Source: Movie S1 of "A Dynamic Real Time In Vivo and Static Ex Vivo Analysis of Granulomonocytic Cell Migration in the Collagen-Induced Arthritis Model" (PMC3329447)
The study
The authors use multi-photon microscopy in living, anaesthetised mice, together with stained tissue sections, to study neutrophils and monocytes (granulomonocytic cells, GMC) in the synovial tissue of joints, in healthy mice, mice with collagen-induced arthritis and arthritic mice given prednisolone.

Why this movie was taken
It is the healthy control. A metatarsophalangeal joint of a healthy C57BL/6 lysM-EGFP mouse was exposed by removing the skin without opening the joint capsule. GMC express EGFP and are drawn by Imaris software as green spheres; magenta is the second harmonic signal of collagen, drawn as surfaces. So both are computer renderings, not raw fluorescence. Single 3D view in a gridded box; imaged volumes were typically 775 × 775 × 250–300 µm. Z-stacks every 5 min for 1 h; clock at lower left. Scale bar 100 µm. A colour bar marked "Time" is at lower right. Cells in flowing blood are too fast to follow at this interval.

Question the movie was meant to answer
How many GMC are present in the tissue of a healthy joint over an hour, and how do they move?

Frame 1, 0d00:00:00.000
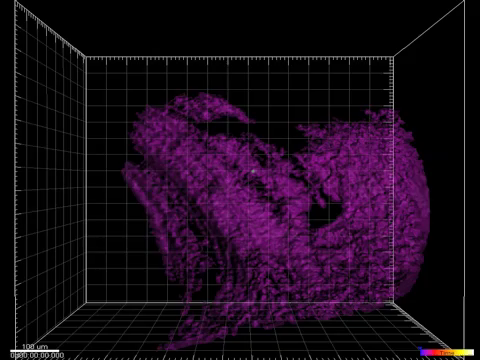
The healthy metatarsophalangeal joint is enclosed in a dense collagen framework, probably capsule and neighbouring connective tissue, whose fibrils generate the second harmonic signal. Its sheets and bundles form an almost continuous shell here. The gaps lack detectable fibrillar collagen and could hold vessels, fat or cell-rich synovium, none of which is labelled.

Neutrophils and monocytes express EGFP from the lysozyme M locus, most strongly in mature neutrophils. In resting tissues generally, they circulate in blood and patrol small vessels, and few cross the wall, because quiescent endothelium displays little of the selectins, integrin ligands and chemokines that make leukocytes roll, arrest and transmigrate. Arthritis switches these signals on, so this joint sets the baseline: how many GMC occupy healthy tissue, and do they crawl, stay put or pass through?

At time zero the joint appears almost empty of GMC. I can make out only one small EGFP-positive cell, beside a narrow gap in the collagen, with no clusters or infiltrate around it. That fits an uninflamed joint. The collagen is drawn translucent, so it should dim a deeper cell rather than hide it, but cells too deep or too weak to be detected, and blood cells in free flow, would be missed. One time point cannot tell whether this cell is resident in tissue, lodged in a vessel or migrating.

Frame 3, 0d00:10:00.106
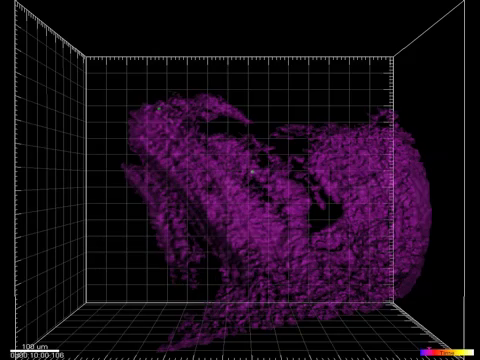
The healthy joint still recruits almost no GMC, and the one already present is not migrating. It holds its place beside the collagen gap at 0, 5 and 10 minutes, shifting by only about 2 µm, no more than the tissue itself seems to drift. Neutrophils crawling in inflamed tissue typically cover about 5–10 µm per minute (about 8 in infected mouse footpad, PMC2645696), so a steadily crawling cell should have moved tens of micrometres. This makes free flow or sustained patrolling unlikely; the cell is probably lodged in a small vessel or resting in the tissue, perhaps a resident lysM-expressing macrophage.

A second GMC becomes visible at 10 minutes at the far end of the collagen shell, well away from the first and absent at 5 minutes. It may have paused in a vessel, or crawled into the detectable depth. Simple uncovering by a shifting collagen surface is less likely, because the surface is drawn translucent. A single sighting cannot show extravasation. Two separate cells do not suggest a shared chemotactic focus.

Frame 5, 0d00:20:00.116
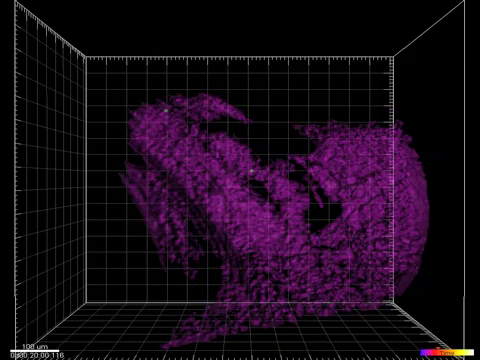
The healthy joint still gains no further GMC, but its two visible cells now behave differently. The first stays lodged beside the collagen gap through 20 minutes, which strengthens the case for a resident or firmly held cell. The second, at the far end of the collagen shell, barely moves until 15 minutes, then appears roughly 10–15 µm away by 20 minutes, toward the joint interior. The nearby collagen edge does not follow, so tissue drift alone is unlikely.

If this is the same cell, it averaged about 2–3 µm per minute over that step, slower than typical interstitial neutrophil migration. It may be briefly crawling along a vessel wall or probing the tissue, using actin-driven protrusion and integrin adhesion; a different cell could also have replaced it between stacks. One step cannot establish directed chemotaxis.

Thin collagen fragments near the central gap disappear, probably through focal drift or surface thresholding; fibrils are unlikely to be digested this quickly in resting tissue.

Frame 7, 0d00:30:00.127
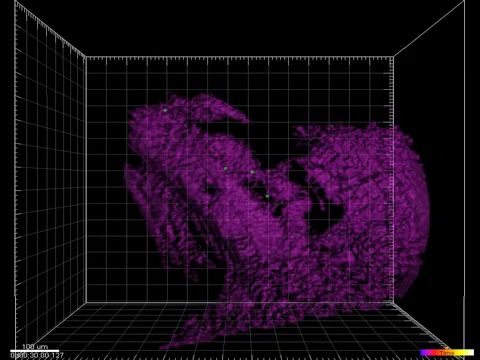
The healthy joint now shows a little more GMC traffic, rising from two visible cells to four, still sparse and unclustered. Three form a loose row near the central gap, 55–60 µm from one to the next and about 100 µm end to end; two sit beside the gap and one over the collagen next to it. A small vessel there could be supplying or holding cells, although no vessel is labelled.

The original gap-side cell is missing at 25 minutes, while another sits roughly 65 µm away along the gap. By 30 minutes a cell occupies the original site again, within about 3 µm of where it was at 20 minutes. One held cell that escaped detection for a single stack explains this most simply, but departure and replacement at the same holding site remains possible. The lower cell's likely 15 µm shift suggests slow crawling, about 3 µm per minute. The fourth appears only at 30 minutes, so its route is unknown.

The cell at the far end stays put after its earlier step, which argues against sustained chemotaxis. Skin removal or imaging might mildly activate endothelium, but neutrophil swarming would normally bring many converging cells, which are absent here.

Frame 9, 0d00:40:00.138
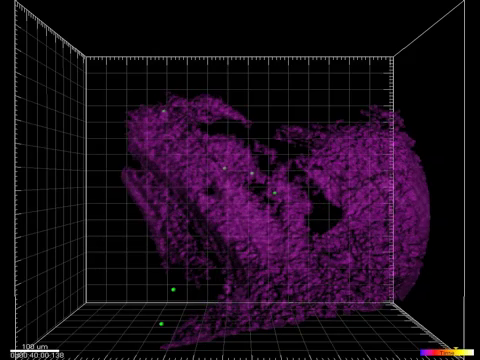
GMC traffic rises again, from four visible cells to five at 35 minutes and six at 40, but the healthy joint still shows no focal infiltrate. Both newcomers lie outside the main collagen shell, in a space without detectable fibrillar collagen, about 75 µm apart and well over 200 µm from the central group, so a single vessel at the central gap cannot easily account for all of them. Their sudden appearance would fit delivery by blood followed by arrest, but they could also have crawled into view from another depth or escaped into surgically exposed tissue. The first moves only about 10 µm in the next five minutes, so it is not carried freely by flow.

The lower gap cell keeps moving slowly: about 10 µm relative to the collagen by 35 minutes, then about 15 µm by 40 in a different direction, away from its neighbours. That is 2–3 µm per minute with a turn, which suggests slow, wandering crawling rather than directed migration toward a source. Whether it is on a vessel wall or in tissue is not shown. The other three stay put, arguing against a shared attractant. Mild activation by skin removal remains possible.

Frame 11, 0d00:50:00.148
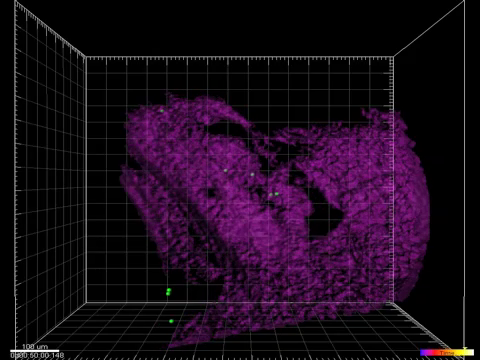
GMC counts rise again, from six cells at 45 minutes to eight at 50, but the healthy joint remains sparse and uninfiltrated. Both additions lie about 10 µm from an existing GMC, one at the lower end of the central gap and one outside the collagen shell. They may be passing cells held in the same narrow vessel, or brief contacts. Division is unlikely, because mature neutrophils are post-mitotic. At this spacing, roughly a cell diameter, the software may also have split an elongated cell into two spheres, especially in the touching outside pair.

The other outside cell holds nearly still until 45 minutes, then a cell lies about 20 µm away at 50, or 4 µm per minute if it is the same one. The neighbouring collagen tip shifts only about 2 µm during that step, so intermittent crawling is likely unless one cell replaced another. The far-end cell steps back about 8 µm, partly reversing its 15 to 20 minute move, as expected of probing rather than chemotaxis. The upper cells by the gap move only a few micrometres, and I see no common attractant or swarm.

Collagen strands lost above the gap by 25 minutes are back at 50, so they were not digested; the detected tissue volume probably changes, which could add to the rising count alongside mild surgical activation.

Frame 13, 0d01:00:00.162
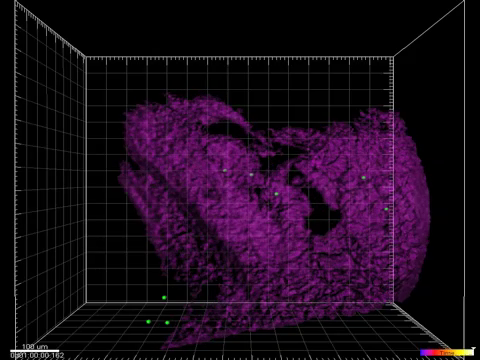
The healthy joint now exchanges GMC without accumulating them: eight are visible at 50, 55 and 60 minutes, but not the same eight. Both close pairs become single by 55 minutes, so they were passing cells, brief contacts or split detections. Which partner stayed is unclear: at the gap, the remaining cell occupies the outer of the two positions, about 8 µm beyond where the single cell lay at 45. The far-end cell, seen since 10 minutes, is missing at 60; it may have left or dropped below detection.

One GMC appears over the previously empty side of the shell by 55 minutes and stays put, and another is about 80 µm away at 60, perhaps newly arrested from blood. Outside the shell, a second lower GMC appears at 55 minutes about 5 µm from where the lower cell rested at 40 to 45, so that cell's apparent 20 µm step may instead have been an exchange of cells. It then lies roughly 20 µm farther out at 60, while its neighbour shifts about 5 and the collagen about 1, so it is probably crawling rather than just drifting with tissue. The gap cells barely move.

Visible GMC thus rise from one to eight over the hour, perhaps through mild surgical activation or a changing detected volume, yet remain scattered and mostly stationary, without swarming or shared direction.

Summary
In resting joints generally, GMC circulate and few enter tissue because quiescent endothelium displays few adhesive and chemotactic signals; neutrophils were absent from naive mouse knee synovium in one study (PMC10148166). This healthy joint, framed by fibrillar collagen, behaves broadly that way. One GMC is visible at 0 minutes, beside the central gap, and a second joins at the far end of the collagen at 10. Two remain at 20, then visible GMC rise to four at 30, six at 40 and eight at 50 and 60. Membership changes: the far-end cell is missing at 60, and two close pairs seen at 50 do not last.

Most GMC barely move, probably held in small vessels or resident in tissue. A few shift 10–20 µm between stacks, about 2–4 µm per minute, which fits slow or intermittent actin-driven crawling if identities are right. Integrins would matter chiefly on a vessel wall, since neutrophil movement through tissue can be largely adhesion-independent (PMC2645696). Additions appear at the gap, outside the collagen and, from 55 minutes, on its opposite side, without swarming or shared direction. Vessels are unlabelled, so extravasation is not shown.

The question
Few GMC are visible: one at 0 minutes, two at 10 and 20, four at 30, six at 40, and eight at 50 and 60. They are scattered, mostly stationary or slow, with occasional short steps and no common direction. The 0 and 60 minute frames bracket the count; the steps at 15–20, 25–40, 45–50 and 55–60 minutes show the movement.

The movie answers partly. It clearly shows sparse visible GMC without infiltration; the companion arthritic movie (S2) shows several hundred in a similar view. It cannot separate tissue from vessel cells. Collagen is drawn translucent here, so it hides little, but spot detection may split or miss cells, and five-minute sampling leaves tracks uncertain. One joint cannot establish a general baseline.

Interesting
First, visible GMC increase eightfold without clustering. Surgery or laser exposure may mildly activate endothelium. Visible collagen also recovers after 20–25 minutes, with lost strands above the gap returning by 50, so a changing detected volume and small numbers could contribute. Confidence: low to moderate. Image longer, vary exposure and laser dose, hold focus on a collagen landmark, and block P-selectin.

Second, a gap-side position is occupied at every time except 25 minutes, and the cell at 30 lies within about 3 µm of the one at 20. One held cell, perhaps a resident macrophage, missed in one stack is simplest; a vascular holding site used by successive cells is the alternative. Confidence: high that occupancy recurs, low on cause. Label vessels with dextran or anti-CD31 and distinguish neutrophils by Ly6G from macrophages by F4/80; photoconversion would test replacement.

Third, GMC outside the main collagen shell make the largest apparent steps, about 20 µm in five minutes, while gap cells at 60 minutes barely move. Exposed periarticular tissue may permit or stimulate crawling more than the gap does, but the 45–50 minute step could be two cells exchanging places, because a cell is again near the starting position at 55. Confidence: low, from few cells. Sample every 30 seconds, correct drift using collagen, and compare compartments across mice.

